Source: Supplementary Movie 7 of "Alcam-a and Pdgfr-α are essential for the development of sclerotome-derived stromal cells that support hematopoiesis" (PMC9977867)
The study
The authors film living zebrafish embryos to follow stromal cell progenitors (SCPs), which arise in clusters at the ventral side of the tail somites and move towards the caudal hematopoietic tissue, a blood-forming niche. They test what the membrane proteins Alcama and Pdgfr-α do in these cells.

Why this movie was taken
It compares SCPs in embryos given two forms of the receptor Pdgfra. Tg(cspg4:Gal4; UAS:Lifeact-eGFP) embryos, in which Lifeact-eGFP marks F-actin in cells derived from the ventral clusters (shown in grey), were injected with a heat-shock construct and heat-shocked at 19-20 hpf. Left panel: full-length Pdgfra (FL, control). Right panel: Pdgfra-ΔPI3K, with two tyrosines that bind PI3K mutated. Confocal time-lapse; the matching figure starts at 23 hpf. Each panel has its own clock, from 00:00:00 to 05:00:00 (left) and 09:54:00 (right); how the two are synchronised is not stated. Scale bars are unlabelled (25 µm in the matching figure).

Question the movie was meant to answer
Do the shape, protrusions and movement of SCPs depend on the PI3K-binding sites of Pdgfra?

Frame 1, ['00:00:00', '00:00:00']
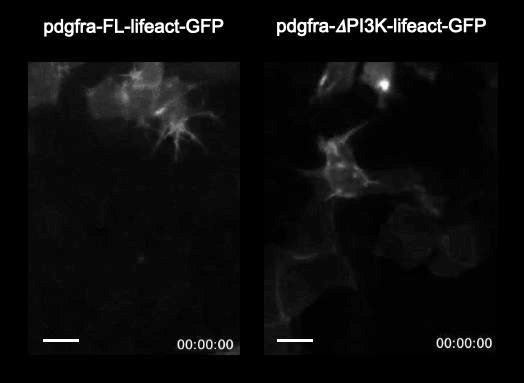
Stromal cell progenitors are leaving clusters at the ventral edge of the tail somites for the caudal hematopoietic tissue, where their descendants help build the blood-forming niche. Pdgfra is a receptor tyrosine kinase. In other migrating cells, its phosphorylated tyrosines recruit PI3K, whose lipid product PIP3 promotes Rac-driven actin assembly and polarised protrusion. The ΔPI3K form breaks that link while leaving other branches of signalling potentially intact. Endogenous receptor is presumably still present, so any defect would probably reflect the mutant interfering with it, perhaps by pairing with it.

In the full-length embryo, the progenitors are still packed together, but a cell at the cluster's edge fans out long, thin, filopodia-like F-actin bundles, most of them into the unoccupied territory ahead, probably ventral. It appears to be exploring before departure, like a leader cell.

In the ΔPI3K embryo, one cell already lies apart from the bright cells above it. Its angular body carries cortical F-actin patches, a few short spikes and one longer process pointing back toward those cells, while dimmer, broad cells lie farther along. Separation and protrusion are therefore not abolished here, though the cells start at different positions and Lifeact levels vary, so one frame cannot establish a difference in motility.

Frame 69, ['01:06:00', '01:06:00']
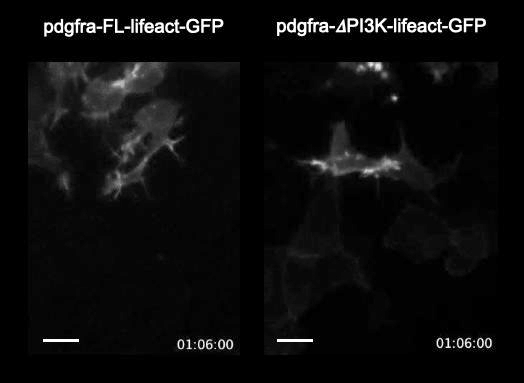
The full-length progenitor at the cluster's edge has left its neighbours, with its F-actin remaining biased toward the territory ahead. It first sweeps its long filopodia to one side, replaces them with a compact tuft of short, actin-rich spikes by 00:42, then pushes out a forked process. By 01:06 the body has pulled free, with a gap behind it and the process bending sideways. Repeated extension and collapse at one end suggests persistent polarity, with actin assembly probably renewing the front while adhesions to the cluster release. Another cell sends out processes nearby.

The ΔPI3K progenitor can also aim ventrally, but does not follow through. It extends one long, F-actin-rich process that way at 00:06–00:12 and has withdrawn it by 00:18. Its ventral edge then draws back about half a scale bar toward the cluster side, and by 01:06 F-actin spreads sideways into two bright ends, although overlap with the dim neighbour may lengthen that band. Losing PI3K input may leave actin assembly active but a front poorly stabilised; contact with neighbours or movement of the surrounding tissue could also explain it. The bright cells above break into rounded puncta, possibly dying, but PI3K-dependent survival, heat shock and light damage cannot be separated here.

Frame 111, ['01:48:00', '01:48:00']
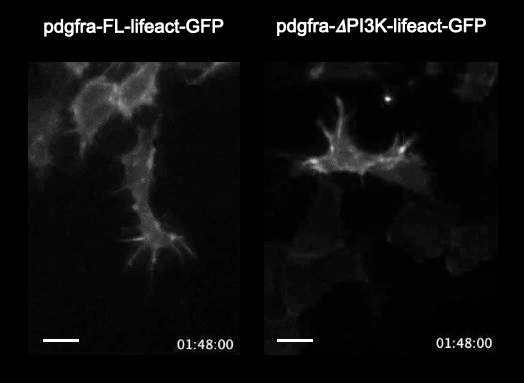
The full-length progenitor resolves several competing protrusions into one leading front. Just after 01:06 it is branched, with a side process, a lateral cluster of spikes and a splayed main process. By 01:24 the main process thickens as the body moves into it. One side branch shrinks steadily, whereas the lateral spikes loop forward at 01:30 and form a long, thin branch at 01:36 before both are gone by 01:42. The cell is now a slender column tipped by a fan of filopodia, with a thin tail toward the cluster. Its front has advanced by about two scale bars in 42 minutes and has outrun its rear, so the cell stretches as it moves. Probably local PI3K–Rac feedback lets one branch win, while membrane tension or actomyosin suppresses the others. A cluster neighbour now points a process the same way.

The ΔPI3K progenitor still builds F-actin, but its body stays put. Its upper process lengthens and branches back toward the cluster side while spikes flare at both lateral ends, though one set could include the dim neighbour. This strengthens the reading of poorly coordinated polarity rather than failed actin assembly, but crowding remains possible.

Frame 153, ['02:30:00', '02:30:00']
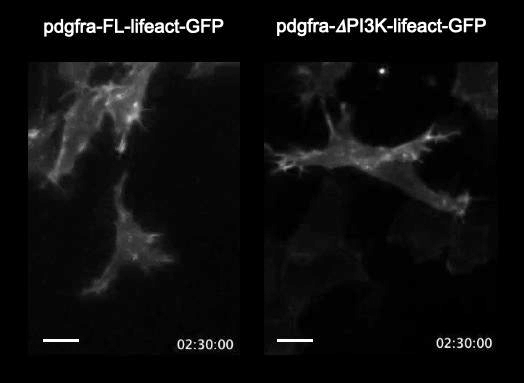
The full-length progenitor now brings its rear forward. Its front gains only about half a scale bar, while the centre of the cell moves more than one as the trailing part thins into a narrow tail that shortens, as if rear adhesions release and actomyosin contracts. Its filopodial fan resolves into one forward process by about 02:06, yet spikes beside it grow into a long lateral extension at 02:24 and a second, broader front by 02:30. The single front was thus temporary, and the cell may be choosing a new direction. Behind it, cluster cells elongate the same way, and one sends an actin-tipped process toward the departing tail.

The ΔPI3K progenitor spreads without clear net advance. Processes lengthen to both sides while the pair toward the cluster persists, one nearing a cell there. The dim neighbour lies against its ventral edge and gains an F-actin-rich tip from 02:18. It remains clearly dimmer than the progenitor, so it is more likely a touching cell than a lobe of the same one. Opposing protrusions probably pull against one another. Since both cells branch, the contrast lies more in coupling protrusion to rear retraction.

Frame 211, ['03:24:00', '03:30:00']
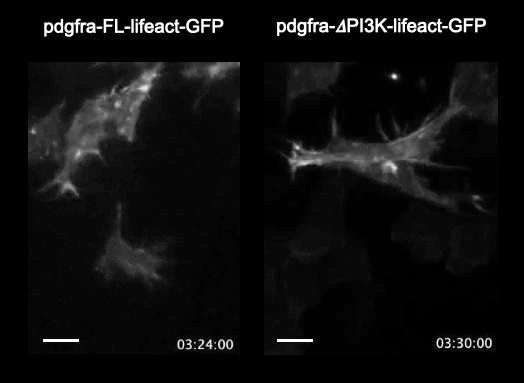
The full-length progenitor is turning: it gives up one front and favours another. Its forward process thins into a long extension by 02:48, shortens by 03:00 and is gone by 03:06, and the body shortens around a broad, spiky front on the other side. The tail tip follows while the leading edge gains no ground, so this looks like rear retraction and repolarisation, perhaps as Rac-driven assembly shifts to the new front. The cell's dimming probably reflects a change of depth, since the cluster stays bright. There, the process aimed at the departing tail has withdrawn, and a neighbour pushes an actin-rich, forked tip ahead.

The ΔPI3K progenitor stretches sideways instead, and its neighbours reach for it. At 02:36–02:48 a dim cell on the cluster side sends a tapering process down to, or very near, one end, then draws it back by 03:00. The progenitor's other end extends to a second dim cell by 03:06 and stays there. F-actin aligns in a cable-like band between the two ends, suggesting tension between anchored sites. The free end draws in slightly, a small lateral shift without ventral advance. So some retraction occurs, but opposing processes persist; contact may help hold them.

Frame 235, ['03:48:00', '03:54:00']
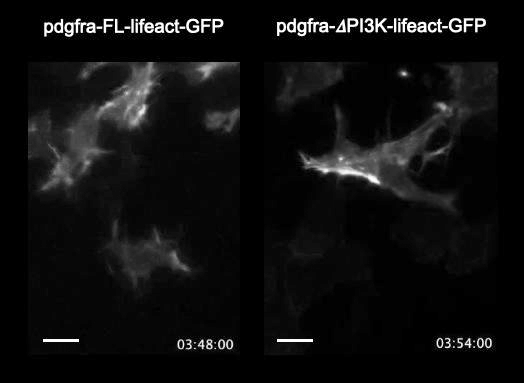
The full-length progenitor is choosing a front again, so its broad front was only provisional. By 03:36 it is star-shaped, with processes in several directions. The downward one then shrinks while the lateral one away from the old tail becomes richest in F-actin, and the body shifts modestly that way as the tail shortens. Competition between protrusions thus still ends in displacement. In the cluster, two cells draw apart, leaving a narrow link.

The ΔPI3K progenitor assembles F-actin strongly toward the ventral side, and that edge moves only about a quarter of a scale bar. An edge patch flares into spikes and fades, then a dense crescent appears at 03:48 and gives way by 03:54 to a band along that edge. This could be a travelling actin wave or ruffle, or a contractile cable. The sideways ends draw in slightly, but the process touching a dim cell persists with an actin-rich tip, and another neighbour's thin strand meets the cell only briefly. Contact may anchor it. The dim lower neighbour still adjoins the body but stays about half as bright, favouring two cells in contact.

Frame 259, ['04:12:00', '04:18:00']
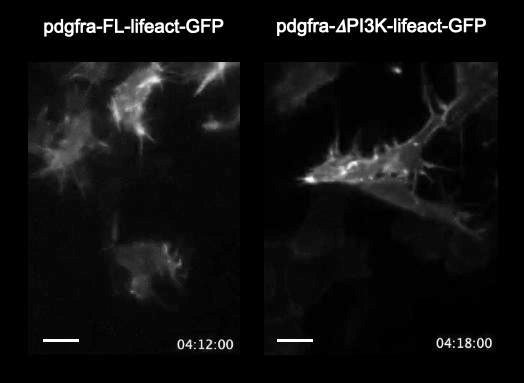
The full-length progenitor briefly reopens the competition between its fronts, then gathers itself in. The downward process that had been shrinking regrows and becomes rich in F-actin by 04:00, then shortens into a lobe as the body becomes compact beside a spiky lateral edge. The cell advances little, trailing a faint tail strand. In the cluster, a bright cell's thin process meets a neighbour's spike at 03:54 and is gone by 04:00. A forked process extends ahead by 04:12, so contact may be redirecting protrusion, though ordinary filopodial turnover would look similar.

The ΔPI3K progenitor loses its ventral F-actin band: it breaks into foci by 04:00, then short spikes multiply along the cluster-facing edge. This fits a transient actin wave better than a stable cable. The free end draws inward and drops ventrally by about a quarter of a scale bar, yet the opposite arm thins toward the dim cell without letting go. The cell therefore moves at one end only, probably because adhesion release at the other lags behind. Its dim lower neighbour lengthens and branches.

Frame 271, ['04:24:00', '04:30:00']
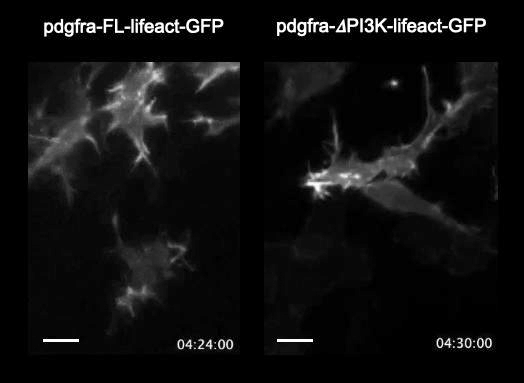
The full-length progenitor restores its ventral front while keeping the lateral one, so its gathering-in was only a pause. The ventral lobe fills with F-actin spikes by 04:18 and reaches farther by 04:24, while filopodia persist at the lateral edge. The tail is still joined to the body, so incomplete rear release may be limiting its advance. In the cluster, the bright cell briefly spans the gap to a neighbour with a thin process at 04:18. By 04:24 that link is gone, and the cell has many spikes and a longer forked front; retraction may free actin and membrane for this, but the order alone cannot prove it.

The ΔPI3K progenitor shifts F-actin from many edge spikes into parallel bundles at its free end by 04:24, then a ventral tuft by 04:30, so local actin focusing survives. The free end drops ventrally by about a fifth of a scale bar in 12 minutes while the opposite arm holds. A bright fragment beside the cell moves the same way at the same time, so the surrounding tissue may be shifting rather than the cell crawling. A dark gap now partly separates the body from the smooth, actin-poor lower cell, supporting two cells.

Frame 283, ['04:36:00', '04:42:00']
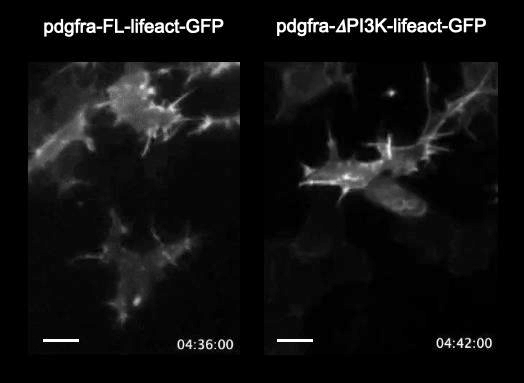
The full-length progenitor is caught between several anchored ends. By 04:30 its spiky outline has drawn into a triangle with straight edges, as expected if cortical tension is pulling between adhesions at the ventral tip, lateral arm and tail. By 04:36 it sends a thin new process from the tail base, while the lateral arm sprouts filopodia. It gains no clear ground. In the cluster, the bright cell replaces its forked ventral process with a row of spikes, then pushes a broad lobe sideways until its filopodia nearly meet a neighbour's actin-rich tip, so it too switches fronts.

The ΔPI3K progenitor swaps its ventral tuft for bundles along that edge and new spikes toward the cluster, but its body stays put and its long arm persists. The smooth lower lobe withdraws its long tail within about six minutes, rounds up and shows ring-like, possibly vacuolar structures by 04:42. This independent behaviour now favours a second cell; if it belongs to the progenitor, rapid retraction remains possible without PI3K binding.

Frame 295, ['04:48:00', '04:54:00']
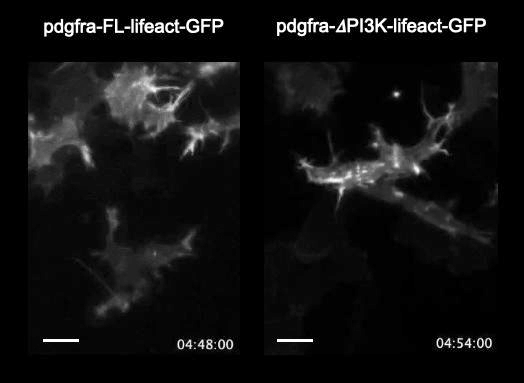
The full-length progenitor swings its ventral front sideways rather than pushing it straight ahead. The ventral tip narrows and lengthens by 04:42. By 04:48 it has become a broad F-actin-rich lobe on the side opposite the lateral arm, which loses its spike bundles and keeps a forked tip. The tail thickens at its end instead of releasing, so the cell widens between three ends with little net advance. In the cluster, a neighbour's process sweeps beneath the bright cell by 04:42, then withdraws to a ventrally pointing brush; the bright cell curls F-actin bundles around a gap and fringes its ventral edge with spikes. Brief contact may reset protrusion, but turnover could do the same.

The ΔPI3K progenitor finally shortens its long arm, leaving forked, looped tips beside the dim cell, so that anchorage is not permanent. F-actin gathers in short bars within the body, which still stays put. The rounded lower lobe re-extends into a long spindle within six minutes and its rings disappear, arguing against dying and again favouring a separate motile cell.

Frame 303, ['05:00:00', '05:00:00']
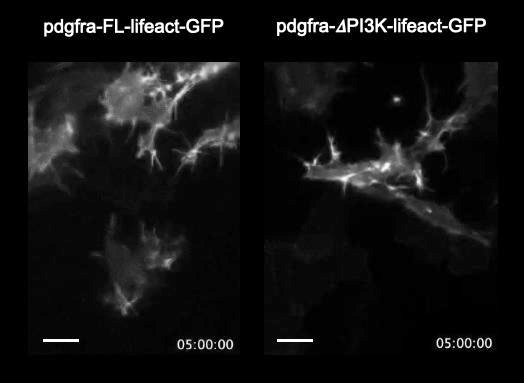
The full-length progenitor pulls its competing ends in and refocuses on the ventral one. By 04:54 the sideways lobe has drawn back beneath the body. By 05:00 the lateral arm has collapsed into a short, spiky tuft while crossed F-actin bundles mark the ventral tip, and the tail is thinner but unreleased. Withdrawing rivals probably frees membrane and actin for one front, though there is little advance yet. In the cluster, the bright cell sends a forked process ventrally by 04:54 and thickens it as its actin-lined gap breaks into small holes, suggesting that cytoplasm follows the filopodia. A neighbour's two-pronged tip becomes a star of filopodia reaching toward that process.

The ΔPI3K progenitor reorganises F-actin within six minutes without moving its body: the short bars give way to longer bundles, the looped arm tips merge into a branched process with one long filopodium, and spikes flare ventrally at the arm's base. The arm still reaches the dim cell. Actin turnover thus stays brisk while displacement does not follow. The lower spindle holds its shape.

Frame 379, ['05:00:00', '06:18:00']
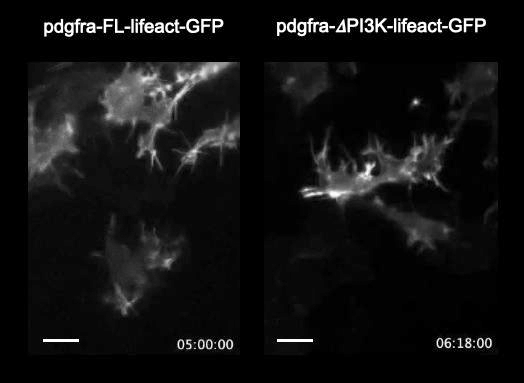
The ΔPI3K progenitor continues a slow ventral shift: its free end and the adjoining body settle by about 0.4 of a scale bar over 78 minutes, while its opposite arm shortens. A bright fragment nearby moves much less over the same period, so some of this is probably the cell's own movement. From 05:24, thick parallel F-actin bundles persist along the free end's ventral edge, outlasting the earlier tufts. They may be adhesion-anchored, contractile bundles rather than a pushing front, because spikes and arched loops keep forming along the opposite, cluster-facing edge. Protrusion thus remains divided despite a stable actin-rich end. The arm stretches to the dim cell by 05:24, thins to a link by 06:00 and bunches into a brush of spikes by 06:18. A faint strand remains, perhaps from the dim cell, so release seems incomplete. At 05:42–05:54 the arm is dimmer than the body and separately outlined, so part of it could be an overlapping second cell.

The lower spindle withdraws its far tip, broadens and grows short spikes as the gap from the progenitor widens, supporting a separate cell.

The full-length recording has stopped at 05:00, so this later, slow movement has no matched control.

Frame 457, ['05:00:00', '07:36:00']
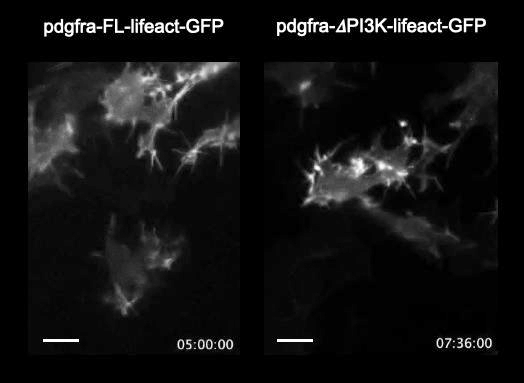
The ΔPI3K progenitor dismantles its stable actin-rich end without turning it into a migrating front. The ventral bundles merge into an arc by 06:30, straighten into a cable by 06:54 and last, fragmenting, until about 07:18; by 07:36 spikes fringe a broader, blunter end. That end has barely advanced, and some of its shift could be tissue drift, since a bright fragment nearby moves farther the same way. Tension along the cable may have held this edge, and its loss let the edge spread.

The arm is not letting go: its brush re-extends to the dim cell by 06:42, forks and loops, then shortens into a branched star by 07:36, with contact now doubtful. From its base, thin processes reach the lower spindle at 06:42 and again at 07:12, each lost within minutes. On the cluster-facing side, F-actin closes into a ring around a dark centre from 07:06 to about 07:18, then collapses into a bright clump by 07:30. This resembles a circular ruffle or large macropinocytic cup, although curled filopodia could look similar.

From 06:30 a dim neck joins the lower spindle to the body, so renewed contact between two cells is likeliest, though a shared lobe is not excluded.

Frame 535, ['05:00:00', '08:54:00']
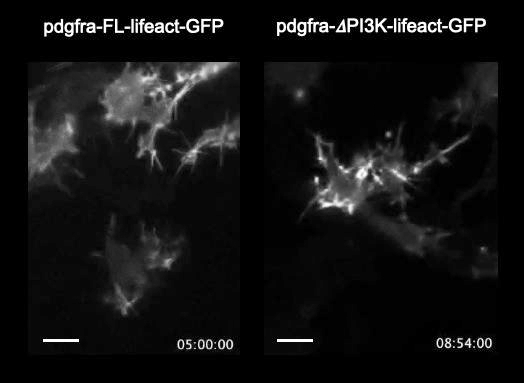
The ΔPI3K progenitor becomes more multipolar without moving its body clearly toward the ventral side. From 07:48 to 08:12 its broad end breaks into long, actin-rich processes, others fork toward the cluster, and the star-shaped arm rebuilds into one straight process that is still long at 08:54. F-actin again thickens along the ventral edge from 08:12, yet that edge barely advances. The cell can therefore sustain individual processes, but none suppresses its rivals or draws the body after it, as expected if PI3K input normally helps one front win. Opposing adhesions could produce the same stalemate.

A process drops onto or near the dim lower spindle by 08:00, branches, and has mostly withdrawn by 08:54. This looks like one cell probing another, although overlap in depth leaves the spindle's identity open.

A dark opening lined with F-actin lasts from about 07:48 to 08:36 before closing or being obscured. It lies beside the place where the earlier ring collapsed and lasts far longer, so it is more likely a gap between processes, or between two touching cells, than a macropinocytic cup.

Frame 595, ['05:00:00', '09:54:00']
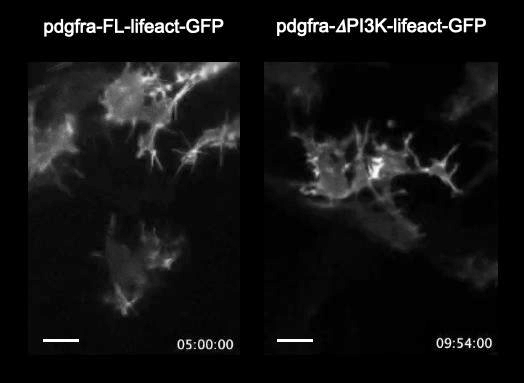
The ΔPI3K progenitor ends as it has behaved for hours, rebuilding protrusions on many sides without moving its body ventrally. Its ventral F-actin is a straight, cable-like band from 09:00 to 09:12, then disperses into thin spikes by 09:30, and that edge gains no ground and slips back slightly. Two long processes rise toward the cluster by 09:36–09:42 and partly shorten by 09:54, while branched ones reach toward the lower spindle.

The arm's straight tip forks at 09:06 and by 09:12 has swollen into a star on a thin, beaded neck, like a growth cone. Cytoplasm has probably entered the tip, but the body does not follow, consistent with poor coupling of protrusion to translocation. Bright F-actin gathers between two body lobes, so two touching cells, rather than one multipolar cell, cannot be excluded.

In these two recordings, intact PI3K-binding sites accompany selection of a front and detachment; their loss accompanies scattered protrusion, with actin assembly spared. In zebrafish heart precursors, PI3K inhibition likewise leaves protrusions in place but unpolarised, and movement slower and misdirected (PMC10651176). One cell each, with different surroundings, supports the link here but cannot prove it.

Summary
Stromal progenitors leave their cluster by extending actin-rich protrusions, choosing a front and bringing the rear after it. Signalling from Pdgfra to PI3K probably biases that choice. The full-length progenitor fans out filopodia at the cluster's edge at 00:00 and has pulled free by 01:06. One front dominates by about 01:42, and the rear draws in by 02:30. Its centre moves about three scale bars ventrally between 01:06 and 03:24. It then repeatedly switches fronts and gains less than half a bar more, and at 05:00 it is gathering around a ventral tip with its tail unreleased.

The ΔPI3K progenitor, already apart from the bright cells at the start, puts out one ventral process at 00:06–00:12 and loses it. Its ventral edge draws back toward the cluster by about 0.7 of a scale bar by 02:42, and the cell stretches sideways, still spanning two ends at 03:30. It then shifts ventrally by about 1.3 bars over six hours, fastest from 03:42 to 04:30, and is many-armed at 09:54, less than half a bar beyond its early ventral limit. A bright fragment beside it drifts dorsally and then ventrally by at least as much, so tissue movement may account for part of this. Actin assembly therefore persists, while its coupling to body movement appears weak.

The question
Partly. Shape, protrusion pattern and movement all differ as expected if the PI3K-binding sites matter. The full-length cell moves about three scale bars in 2.3 hours, whereas the ΔPI3K cell needs six hours for little more than one and stays multipolar. Filopodia and F-actin bundles still form, so the sites do not appear to be needed for protrusion itself. This resembles zebrafish heart precursors, in which PI3K inhibition leaves protrusions unpolarised and movement slow and misdirected (PMC10651176). The full-length cell also becomes multipolar and slow after 03:24, so the difference is one of degree. One main cell per condition, different starting positions and neighbours, uncertain cell boundaries, tissue drift, unstated synchronisation and no control after 05:00 prevent a firm causal answer.

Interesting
First, the ΔPI3K cell repeatedly builds F-actin bands along its ventral edge (03:54, 05:24–07:18, 09:00–09:12). They could be contractile cables that resist advance. I am confident they recur, but unsure of their function; a myosin II reporter and laser cutting would test for tension.

Second, the full-length cell slows and multiplies its fronts after 03:24 while keeping a tail. It may be pausing to reorient, as zebrafish mesendoderm cells do when they alternate runs with tumbles (PMC5010735), nearing its destination, or held by its rear. The slowing is clear, its cause is not. Landmark labels, longer tracking and tail ablation would separate these.

Third, progenitors touch neighbours with thin processes: a cluster cell spans a gap at 04:18, a dim cell reaches down toward the ΔPI3K cell at 02:36–02:48, and that cell's own arm repeatedly reaches another. Contact could redirect or anchor cells; Alcama, an adhesion molecule, is a speculative candidate. Confidence is low, because depth overlap can mimic contact. Two-colour mosaic membranes, contact-triggered ablation and Alcama loss would test this.

